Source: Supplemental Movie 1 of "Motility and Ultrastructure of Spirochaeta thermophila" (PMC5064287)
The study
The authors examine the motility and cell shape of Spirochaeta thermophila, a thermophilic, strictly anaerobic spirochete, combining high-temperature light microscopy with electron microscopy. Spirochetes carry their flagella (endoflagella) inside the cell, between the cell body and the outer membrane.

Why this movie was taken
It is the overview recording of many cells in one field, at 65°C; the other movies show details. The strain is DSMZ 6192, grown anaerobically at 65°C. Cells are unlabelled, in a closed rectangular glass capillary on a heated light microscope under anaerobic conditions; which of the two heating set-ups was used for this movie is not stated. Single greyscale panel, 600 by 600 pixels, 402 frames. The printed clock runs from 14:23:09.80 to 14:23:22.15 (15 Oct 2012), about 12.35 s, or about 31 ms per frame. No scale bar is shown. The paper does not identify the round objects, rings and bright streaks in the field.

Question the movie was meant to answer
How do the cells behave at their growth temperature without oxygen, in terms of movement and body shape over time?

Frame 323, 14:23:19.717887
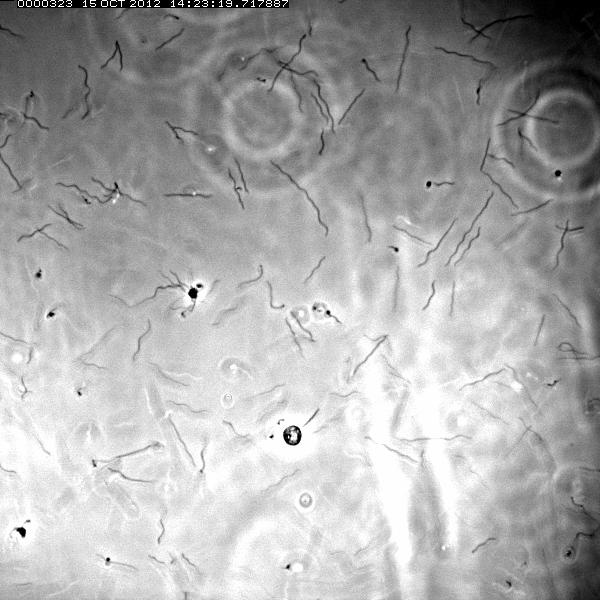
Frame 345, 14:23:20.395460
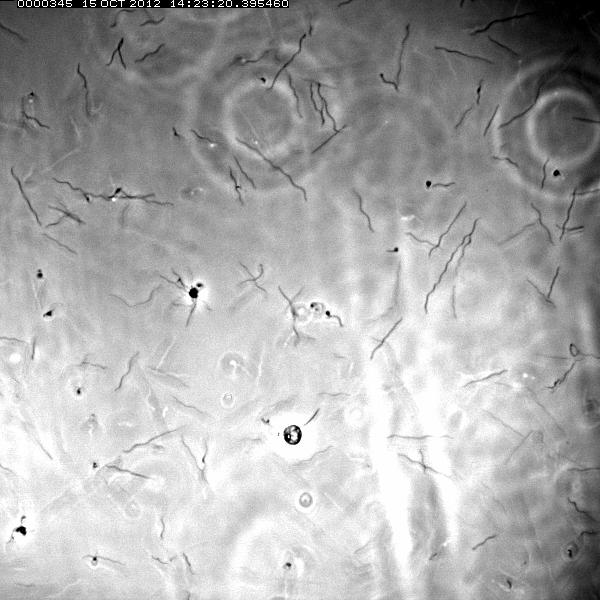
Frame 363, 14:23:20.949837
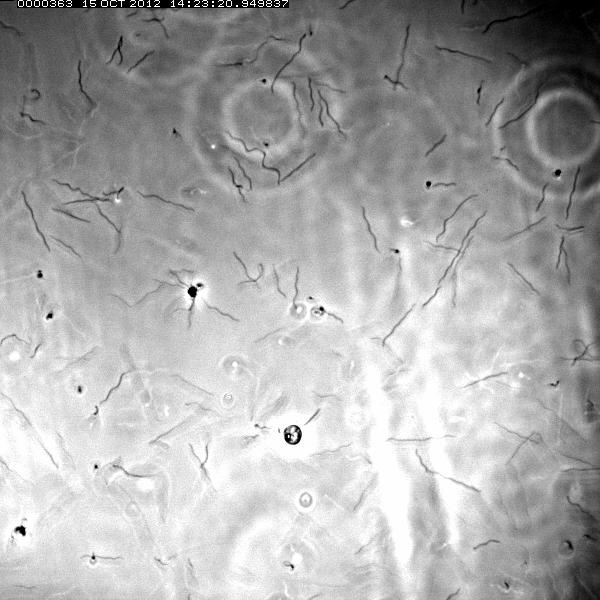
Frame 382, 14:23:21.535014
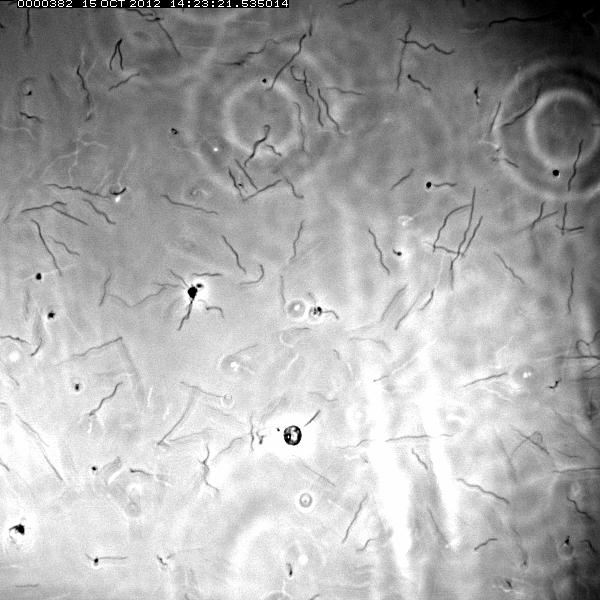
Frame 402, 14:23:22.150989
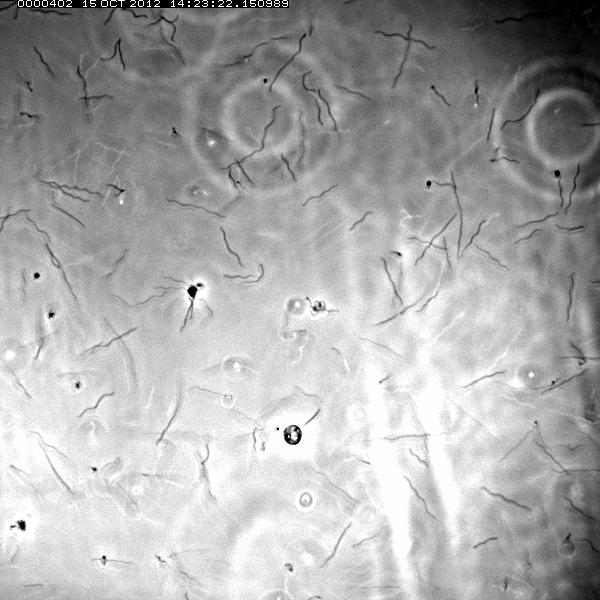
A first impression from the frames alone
A free long cell buckles, folds side by side on itself, keeps a closed end loop, then reopens on a new heading. Frames show the front stalling while the rear advances, then a kink, a compact doubled thread less than half the former length, a small loop at one end near frame 390, and near-full extension by frame 402 on a different heading. No particle holds it. Opposed drive from the two ends is an inference. The fold-and-reopen sequence could be a way for a long or predivisional cell to reorient, since its drive can buckle a longer elastic body more easily. A joined pair whose halves switch separately is an alternative.

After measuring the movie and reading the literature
Long spirochete folds double, then opens again
One long swimming bacterium stalled at its front, folded lengthwise into a double thread with a loop at one end, and opened out again within about a second; the authors had already cut this same scene out as their movie of rapid cell flexing.

What could not be tested comes first. The cause needs the rotation of each end flagellum; a joined pair needs a septum label; a reorientation role needs many cells and a later heading. None is possible here. The one test I ran for twisting came out negative: width along the doubled thread shows no more nodes than single cells do, though without a positive control.

The fold itself is real, in one cell of one recording. The cell swims up and left; its front tip slows from about 2.0 to 0.3 px/frame while the rear keeps coming at 1.5. The body grows wavy and kinks. At 367-368 a spur stands out from the former front half. Over 12 frames (0.37 s) it grows from 9 to 41 px while both free arms shorten. The doubled thread is 1.65 times as dark as single parts of the same cell, in 7 of 7 spans, with no overlap of values. One tip then withdraws along the other arm, a loop remains at one end, and it opens at 396. Contour is 93-95 px before and 92-96 px after, so this is one connected body. Traces during folding fall short (73-83 px), which I attribute to overlap or tilt without proof.

Three details of the first reading change. The body axis turns by about 89 degrees, but the movie ends six frames after opening, so no new heading is shown. The cell has neighbours: its rear tip touches a long cell, and a short cell comes close to the spur and meets the thread at 383-385, so a collision or hooking trigger stays open. The dark mid-body spot is background.

Loss of coordination between the two ends is the best cause on offer, about 0.6. The stall precedes visible contact, and a review says same-direction rotation twists the body and stops swimming.

The event is already published. Movie 5 is frames 280-402 of this recording, shown for very rapid flexing; the text reports 180-degree bends, ends in close contact and knot-like structures. Movies 2-4 match the same recording, so the set holds no independent repeat.

What remains new is only the order of events in this cell. It resembles plectonemes of long gliding cyanobacterial filaments (PMC12286601), where twisting was shown; here it was not, so I give twist 0.2. Faster, higher-magnification recording with fold frequency against cell length would decide it.

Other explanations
Two unconnected overlapping cells: contour is continuous and of equal length at 340-350 and 396-402; below 0.05. The shortfall at 364-370 is the only measurement that leans its way.
Joined or predivisional pair: not excluded, about 0.3, compatible with the best explanation. The dark mid-body spot is stationary background, not a septum. Needs a membrane or septum label.
Triggered or hooked by a neighbour: about 0.2. Front stall (from about 350) precedes rear contact (about 361), but an out-of-focus cell is already descending nearby, is close to the spur at 370-371 and touches the thread at 383-385. Depth is unknown.
Passive sticking of the front to glass: about 0.15; the tip stays within about 4 px over 350-364, then is pulled in.
Focus or projection artefact: below 0.03; doubled darkness without overlap of ranges and resolved loops.
(Triggers may act together with loss of coordination.) Reorientation strategy of long cells: untested; one event, no fold frequency by length, no later heading.

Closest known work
Nearest: PMC5064287 (opened, source), the same event, published as Movie 5 and described as 180-degree bending and knot-like structures. Left as new: the order of events (front stall, small spur, growth by shortening of both arms, run-off at one end) in 1 cell; no new kind of behaviour.
PMC12286601 (passages opened): gliding filamentous cyanobacteria; 61 cases of buckling and plectonemes, nearly all over 400 um; ends lose coordination, then the plectoneme resolves. Same sequence; differs in being multicellular, gliding, and with twisting actually shown.
PMC7225975 (passages opened): same-direction rotation twists the body; also says the spirochete body is 'not too flexible to be buckled by mechanical stress', which this one cell does not fit.
PMC4541324 (search abstract only): Paramecium buckles against walls.
Older flexing work on Spirochaeta is cited by the source; I did not reach it.

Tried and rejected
Twist test by width along the doubled thread: no sign of winding, no positive control. Septum from the dark mid-body spot: rejected, stationary background. Independent repeats in Movies 2-5: rejected, same recording. Fold frequency against length: not measured; 9 frames surveyed by eye show bent and hooked cells and no second clear double thread, sensitivity unknown. Automatic length census: dominated by fragments. No pixel size, so no micrometres. First tracing script failed, rerun. Not run: septum label, flagellar rotation, continuous tip tracking.

